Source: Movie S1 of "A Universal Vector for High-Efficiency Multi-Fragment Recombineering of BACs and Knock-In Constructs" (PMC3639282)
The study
The authors build a modular cloning vector for making BAC transgenes and knock-in constructs, and test it in mice. One test inserts an eGFP-Cre fusion, followed by IRES-puromycin resistance, at the start codon of the endogenous Six2 gene. Earlier work showed that Six2 expression labels nephron progenitor cells in the developing kidney.

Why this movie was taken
To follow the Six2 lineage and test the Cre part of the knock-in. Embryonic mouse kidney (Six2+/GCiP; Rosa26 tdRFP), dissected at E13.5 and cultured on a porous membrane at 37°C. Single panel, merge of brightfield (grey), GFP (green: eGFP-Cre made from the Six2 locus) and tdRFP (red: Cre reporter, switched on by Cre recombination and inherited by descendants; overlap with green can look yellow). Widefield time-lapse; methods state one scan every 30 min for 48 h, but the file has 139 frames, so the exact interval is unsure. No clock or scale bar.

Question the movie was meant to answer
Where and when do the green and red signals appear in the growing kidney, and how do they relate to each other over time?

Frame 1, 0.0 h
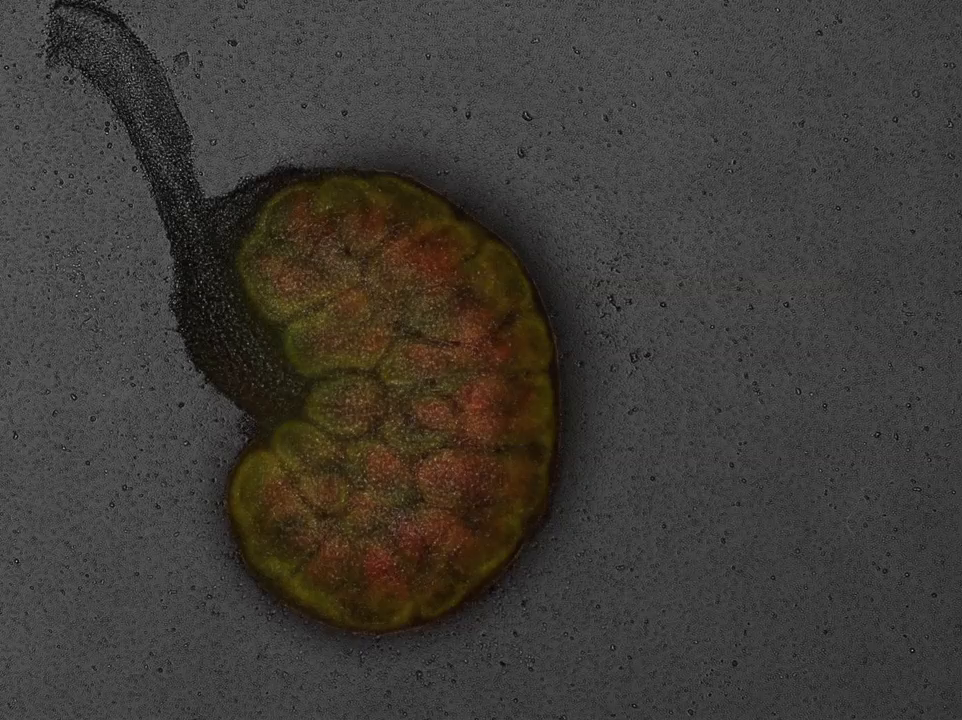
The nephron progenitors of this E13.5 kidney occupy an outer shell, with their descendants already lying inside it. In the developing kidney, a branching epithelial tree, the ureteric bud, carries caps of Six2-expressing mesenchyme around its tips. Cap cells release GDNF, which drives branching, while Wnt9b from the bud supports cap renewal and induces some cells to turn epithelial and build nephrons. Six2 holds cells in the progenitor state and falls as they commit.

The knock-in reads both halves of this history: eGFP-Cre reports current Six2 locus activity (with some lag from protein persistence), whereas tdRFP permanently marks any cell in which Cre has acted, and its progeny. The culture tests whether tdRFP-only cells accumulate inward while the progenitor shell persists.

Recombination has clearly begun before filming. eGFP-Cre overlaps tdRFP along the cortical rim and around lobe margins, as expected for caps, while rounded interior clusters carry mostly tdRFP, probably early nephrons that have shut Six2 down. The dark seams between lobes are probably unlabelled stroma or bud branches. The ureter and its surrounding tissue at the hilum lack appreciable signal, fitting their separate origin. Widefield blur stacks caps over deeper nephrons, so overlap need not mean co-expression within one cell.

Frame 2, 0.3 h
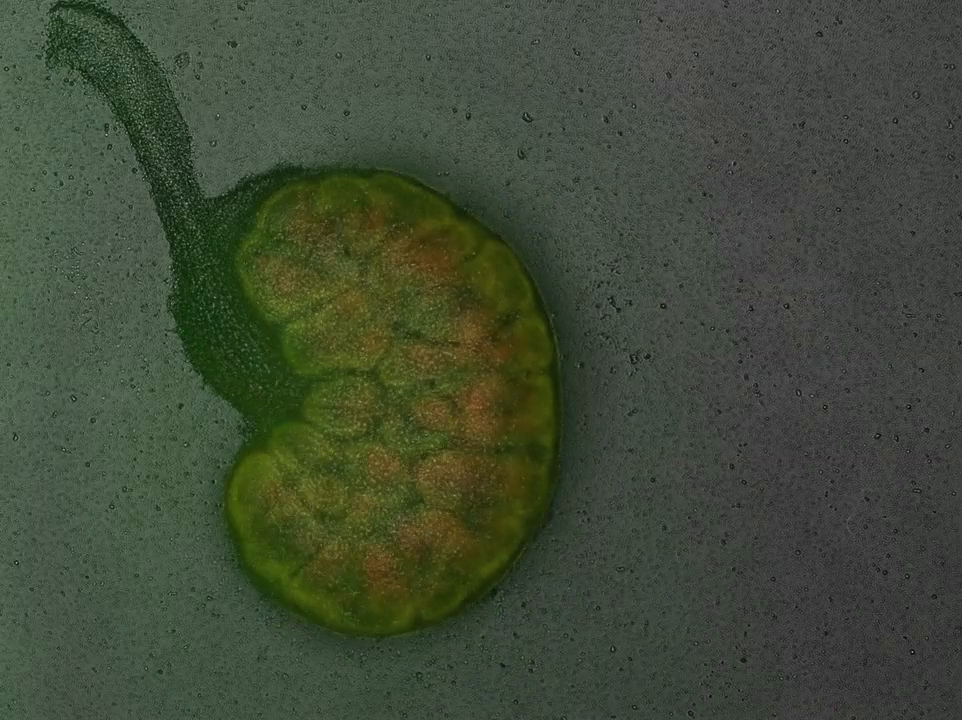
The kidney has not visibly changed its pattern of progenitors and descendants. The caps keep the strongest eGFP-Cre signal along the cortical rim and lobe margins, and the same tdRFP-rich clusters lie inside them, with the same seams between lobes. That is expected for about 20 minutes, since a new bud branch or a cap cell's conversion to epithelium generally takes many hours.

The ureter and hilar tissue have not switched on Six2: the GFP-channel rise there also covers the cell-free membrane, uneven across the field, so it is background, probably from illumination or medium fluorescence. The same haze shifts the interior clusters toward apparent overlap, so this is not evidence that early nephrons have reactivated Six2 or lost tdRFP, a heritable mark. Until the background settles, the contrast between rim and interior is a safer guide to Six2 activity than absolute GFP brightness.

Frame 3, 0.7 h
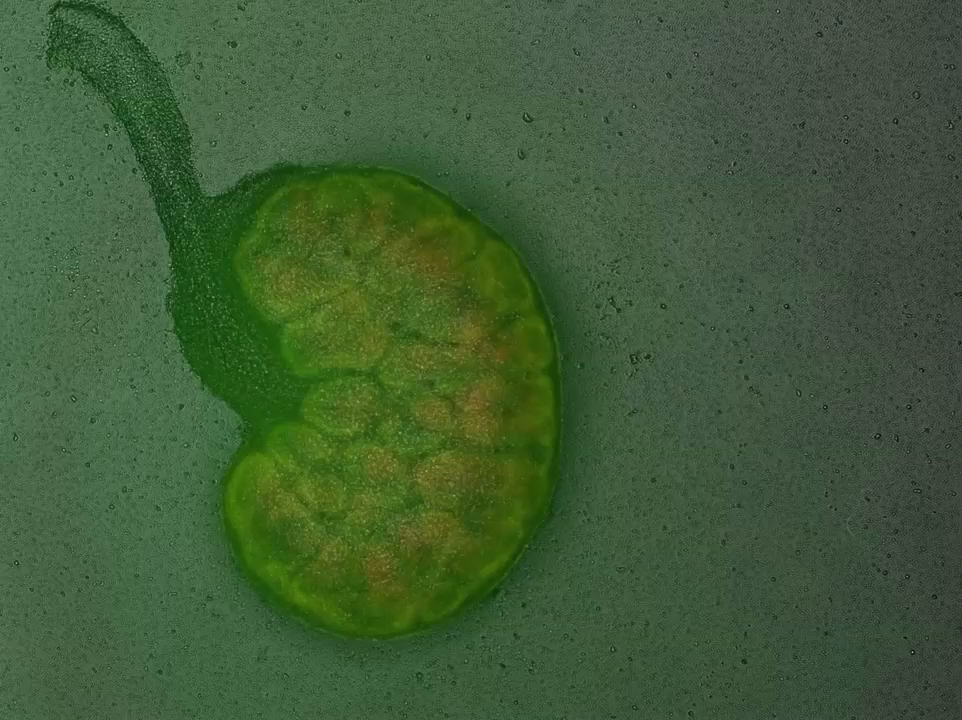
The progenitor caps and their descendants keep the same arrangement. eGFP-Cre still peaks along the cortical rim and lobe margins, and each tdRFP-rich cluster and seam can be matched to its earlier position, so no new bud branch or nephron has formed. The GFP-channel rise continues over ureter, hilum and bare membrane alike, so it still gives no evidence of Six2 induction. It also explains why the interior clusters look less purely tdRFP.

The organ may be starting to spread: its outline sits very slightly further out at the lower pole, the convex cortex and the tissue beside the hilum, while the lobes keep their layout. If real, this is probably the explant settling and flattening on the membrane, as cultured kidneys commonly do once surface tension and adhesion draw them down. Proliferation would hardly show in 20 minutes. The shift is small enough that later frames must confirm it.

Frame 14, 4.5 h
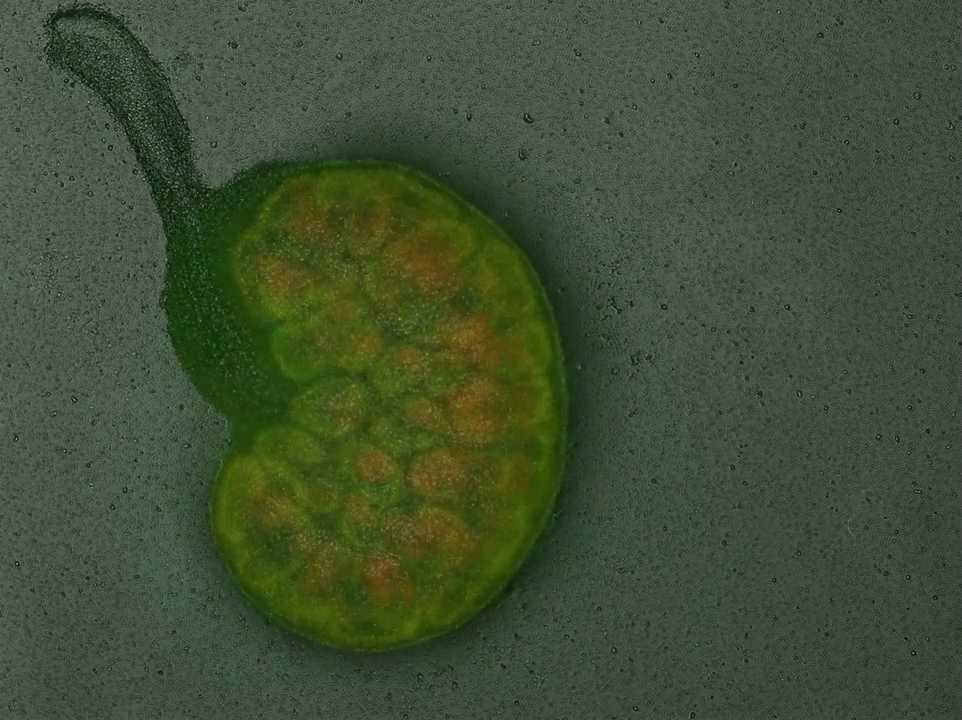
The kidney is spreading while keeping its architecture, which confirms the slight expansion suspected earlier. Both poles, the convex cortex and the hilar tissue have moved outward gradually, making the organ roughly 4-5% longer and wider, yet the same lobes and clusters can still be matched. Flattening onto the membrane probably dominates, with some contribution from proliferation. No new bud branch can be resolved.

Nephron-lineage descendants now stand out more clearly inside the progenitor shell. Part of this is the GFP-channel haze fading over tissue and bare membrane alike after about 2 h, so it does not show Six2 shutting down. But tdRFP-rich cores also emerge in lobes beside the hilum where they were faint, beginning before the haze had cleared. Reporter protein is probably accumulating in already recombined cells, perhaps with new recombination; thinning tissue could also reveal deeper clusters. The cortical caps retain eGFP-Cre, so progenitors persist as their marked descendants become more visible.

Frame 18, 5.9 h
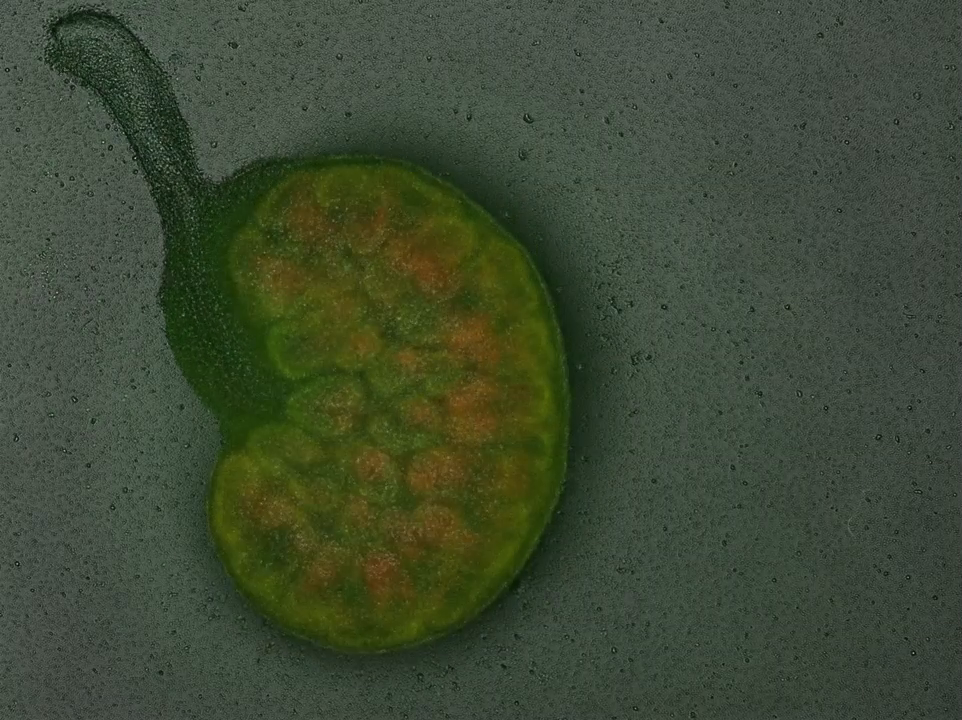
The kidney is still spreading slowly, with its progenitor shell intact. Both poles and the lobes flanking the hilum have crept outward by only about 1% of the organ's length, and the lobes beside the hilum bulge slightly further into the hilar tissue. Continued flattening on the membrane probably explains most of this, with proliferation adding to it. Every large tdRFP-rich cluster keeps its neighbours, so no new bud branch or nephron can be resolved.

The nephron-lineage cores look more purely tdRFP, but the GFP-channel signal also fades over the ureter and bare membrane, so this contrast does not show new Six2 shutdown or faster recombination. The caps look dimmer too, yet eGFP-Cre still peaks in them along the cortex and lobe margins, with tdRFP overlapping it. Persistent caps around stable, marked cores fit progenitors maintaining themselves outside their descendants, although this interval cannot show cells passing from one to the other.

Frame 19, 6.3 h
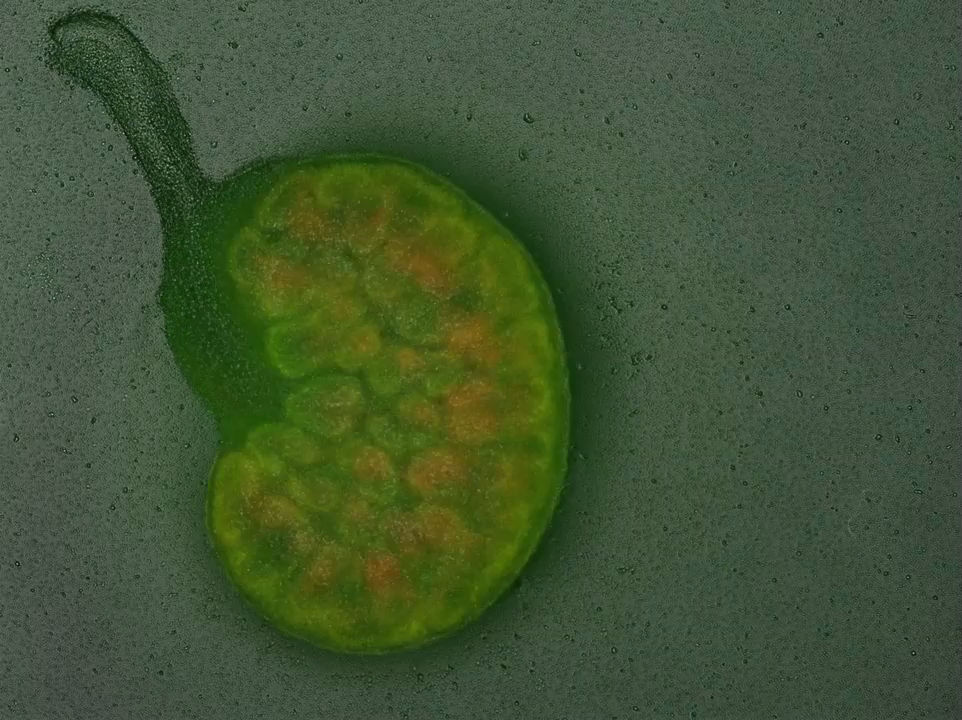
The progenitor caps and nephron-lineage cores have kept their arrangement, and this interval shows no new branch, nephron or change in Six2 activity. GFP-channel signal rises across the whole organ, including the ureter and hilar tissue, and spreads into the bare membrane around it. tdRFP brightens at the same moment, by about a sixth over the kidney. A joint jump of that breadth in about 20 minutes fits a change in illumination or exposure far better than new reporter protein, which must be transcribed, translated and matured. It also reverses the previous interval's fading, which supports reading the caps' dimming then as imaging rather than Six2 loss.

The caps are brighter but no more sharply defined, so they have not become more distinct from their surroundings. Around the lobes facing the hilum, eGFP-Cre still traces a thin shell around interiors carrying more tdRFP. That is the layout expected if progenitors line the outside of each lobe while their marked descendants lie within. The cores' shift toward apparent overlap follows the added GFP-channel signal and does not indicate Six2 reactivation.

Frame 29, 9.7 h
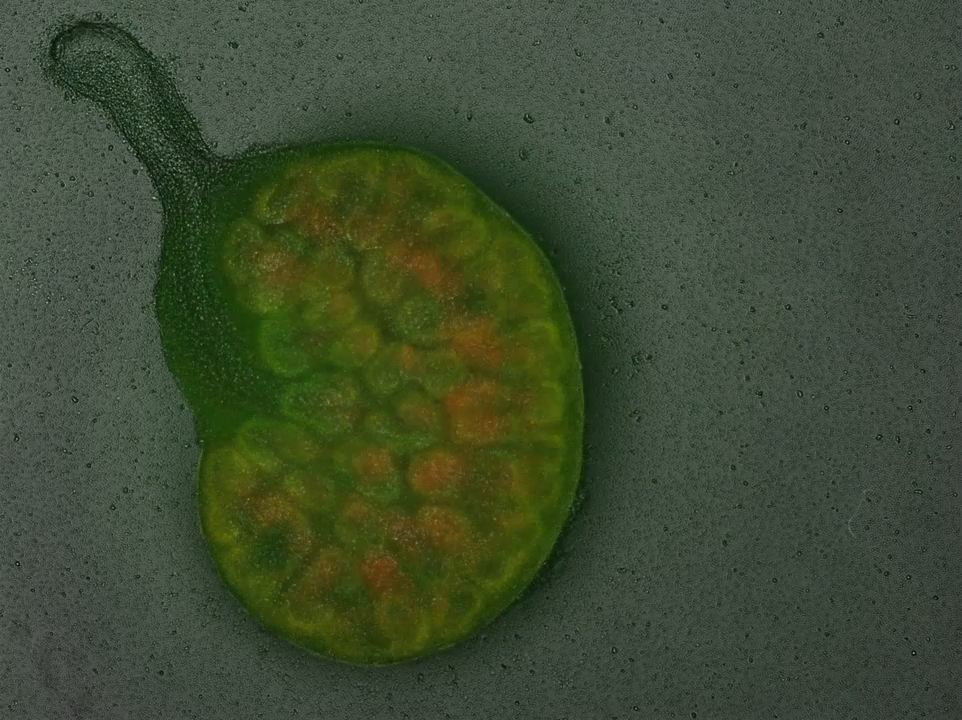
The kidney keeps spreading, and its progenitor shell is resolving into separate cortical units. The outline moves out gradually on every side, making the organ about 4% longer and 6% wider, while the lobes facing the hilum push slightly further into it. Along the convex cortex, the once nearly continuous eGFP-Cre/tdRFP rim is now divided by radial seams, and small rings appear near the lower pole. These are probably caps around individual bud tips, separated by stroma and brought into view as the explant flattens; new branching could contribute, but no tip can be seen splitting. A thin, weakly labelled margin outside the caps widens, probably capsule and stroma spreading ahead of them.

The tdRFP-rich cores keep their neighbours, and near the lower pole an arc of marked cells frames a clearer unlabelled centre, possibly a bud branch. GFP-channel signal falls over the ureter and membrane too, so the caps' dimming does not establish Six2 loss.

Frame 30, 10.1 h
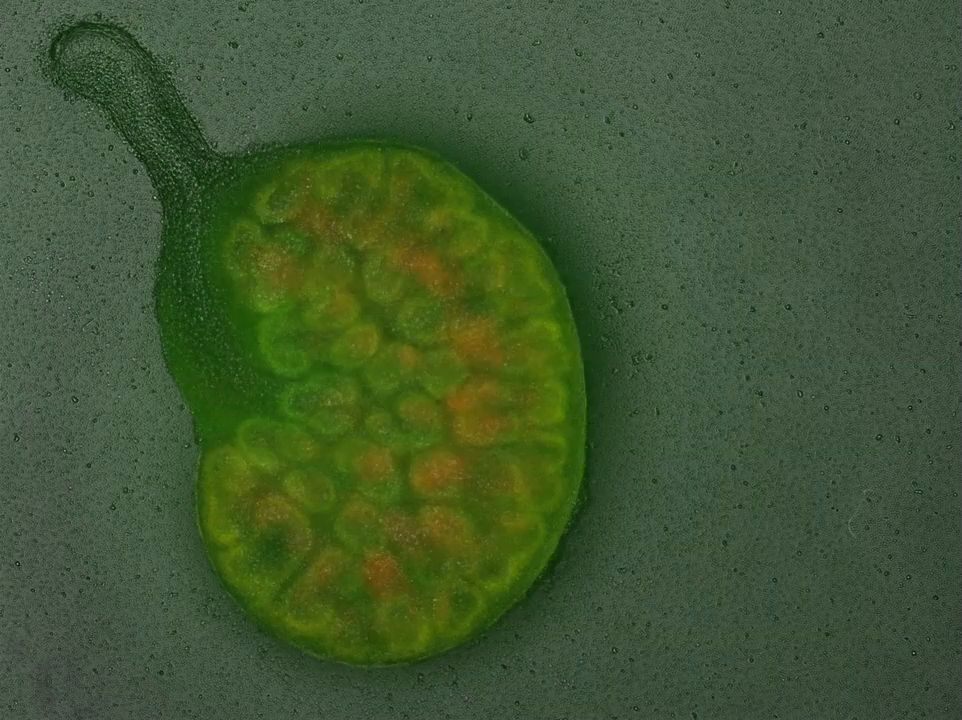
The kidney's progenitor caps and nephron-lineage cores have not visibly rearranged in this interval. The outline has barely moved, and the arc of marked cells near the lower pole still frames its unlabelled centre. The GFP-channel rise extends across the hilum, ureter and bare membrane, and tdRFP brightens over the organ with it, so it gives no evidence of Six2 induction, or of Six2 reactivation in the cores.

The caps still form thin, bracket-like shells around the outer ends of cortical units, with seams between neighbours. This fits cap mesenchyme covering individual bud tips. They are brighter but no sharper than at 9.7 h, so nothing here suggests that the separation reached by then was a focus effect.

The caps facing the hilum carry less tdRFP than the convex cortical caps: along the eGFP-Cre outlines, tdRFP stands out only about 60% as strongly at the hilum. The tdRFP signal itself is weaker there, so GFP-channel background cannot be the whole explanation. The hilum-facing cells may have recombined later or less completely, although the convex border, seen edge-on, could also stack more marked cells.

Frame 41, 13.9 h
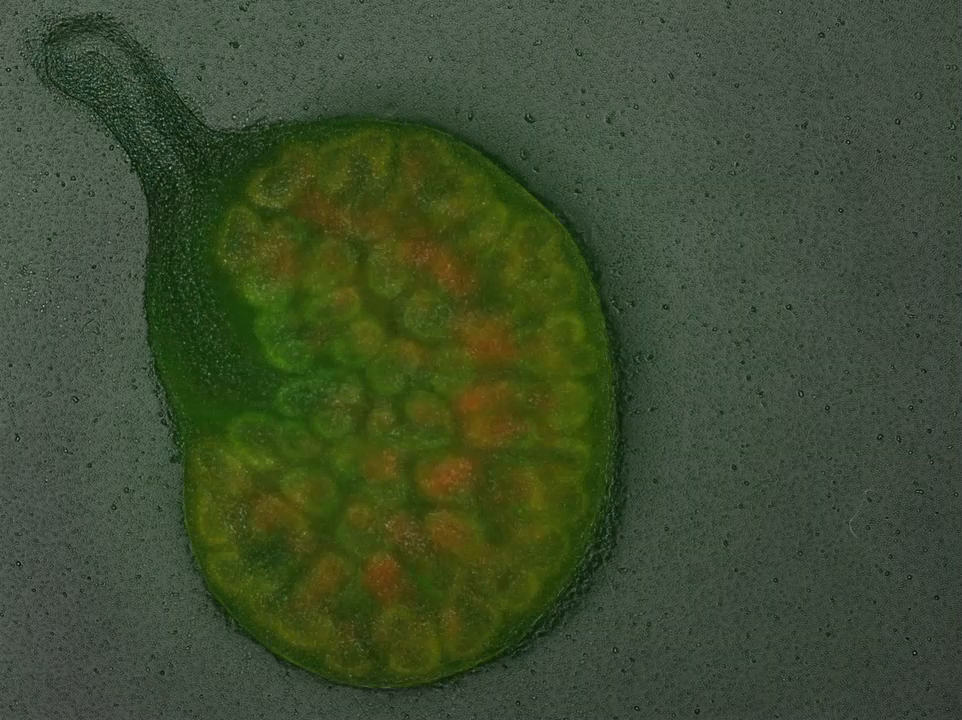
The kidney is spreading faster, especially at its margin: it is now about 9-10% longer and wider, with the convex edge advancing most and speeding up late in the interval. The tdRFP-rich cores shift only a little and keep their neighbours, whereas the cortical units travel further out, as expected if expansion adds up from centre to edge. A rough fringe now lines the convex border beyond the caps, probably capsule or stromal cells crawling onto the membrane, and the ureter's free end also broadens. Flattening and outward migration probably lead, with proliferation contributing.

The caps have moved out with the cortex and remain outside their descendants. Some now appear as rounder arches or small rings, which could reflect bud tips swelling before branching, or simply thinner tissue; no tip visibly splits.

GFP-channel signal falls over the membrane as well, so the dimmer caps do not show Six2 loss, nor do the purer-looking tdRFP cores show new commitment.

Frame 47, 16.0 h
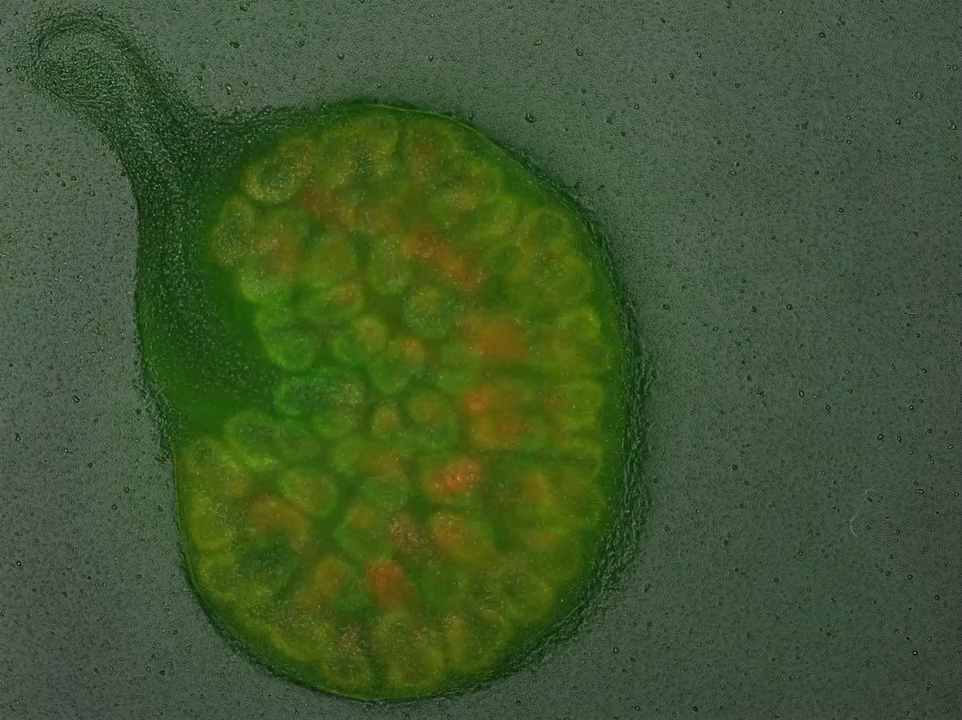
The kidney keeps flattening outward, adding roughly 4-5% to its length and slightly more to its width in about two hours. The tdRFP-rich cores barely move and keep their neighbours, the caps on the convex cortex travel further, and the rough border beyond them advances most and widens. This gradient supports spreading led from the margin, probably by capsular or stromal cells crawling on the membrane and by thinning tissue behind them, with proliferation adding less. The hilar edge and the ureter's outer tissue spread too.

The progenitor caps along the upper convex cortex now show as more distinct rounded rings, still carrying both eGFP-Cre and tdRFP. Because they emerge gradually as the cortex spreads, thinning or swelling bud tips probably contribute alongside focus, but no tip visibly divides.

GFP-channel signal rises over ureter, hilum and bare membrane alike, so the brighter caps do not establish Six2 induction, nor do the more yellow cores show reactivation.

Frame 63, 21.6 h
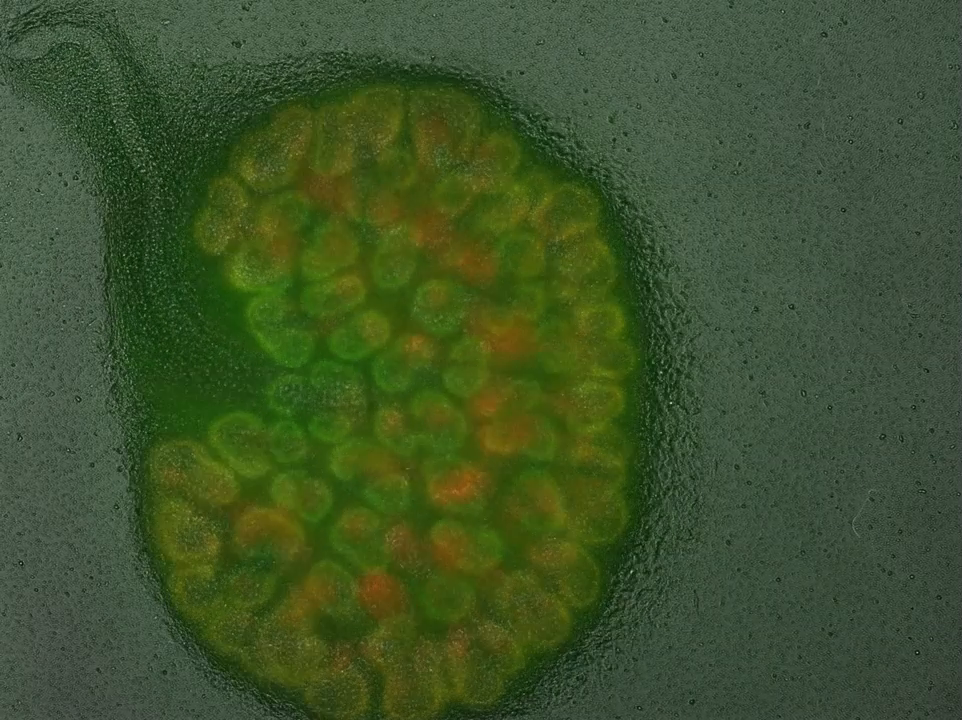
The kidney's spreading now pulls its progenitor units apart. The labelled domain is roughly 8-11% wider, depending on the level measured, and the lower pole has outgrown the field. The tdRFP-rich cores near the middle move little, while dark, probably stromal, seams widen between units and the labelled border turns from smooth to scalloped as cortical caps bulge separately. On the upper convex side, the last smooth edge roughens within the first hour or two, then becomes a broad fringe. Those cells lack appreciable tdRFP, which supports a capsular or stromal origin outside the Six2 lineage.

Small eGFP-Cre-bearing lobules gradually become distinct beside larger upper cortical units and a core near the lower pole. They may be caps around newly branched tips, but thinning could also expose existing ones; no split can be followed. Several interior units now show an eGFP-Cre rim with a tdRFP-rich core to one side, as expected if early nephrons lie beside persisting caps. Overall GFP brightness still fluctuates, so it cannot time Six2 shutdown.

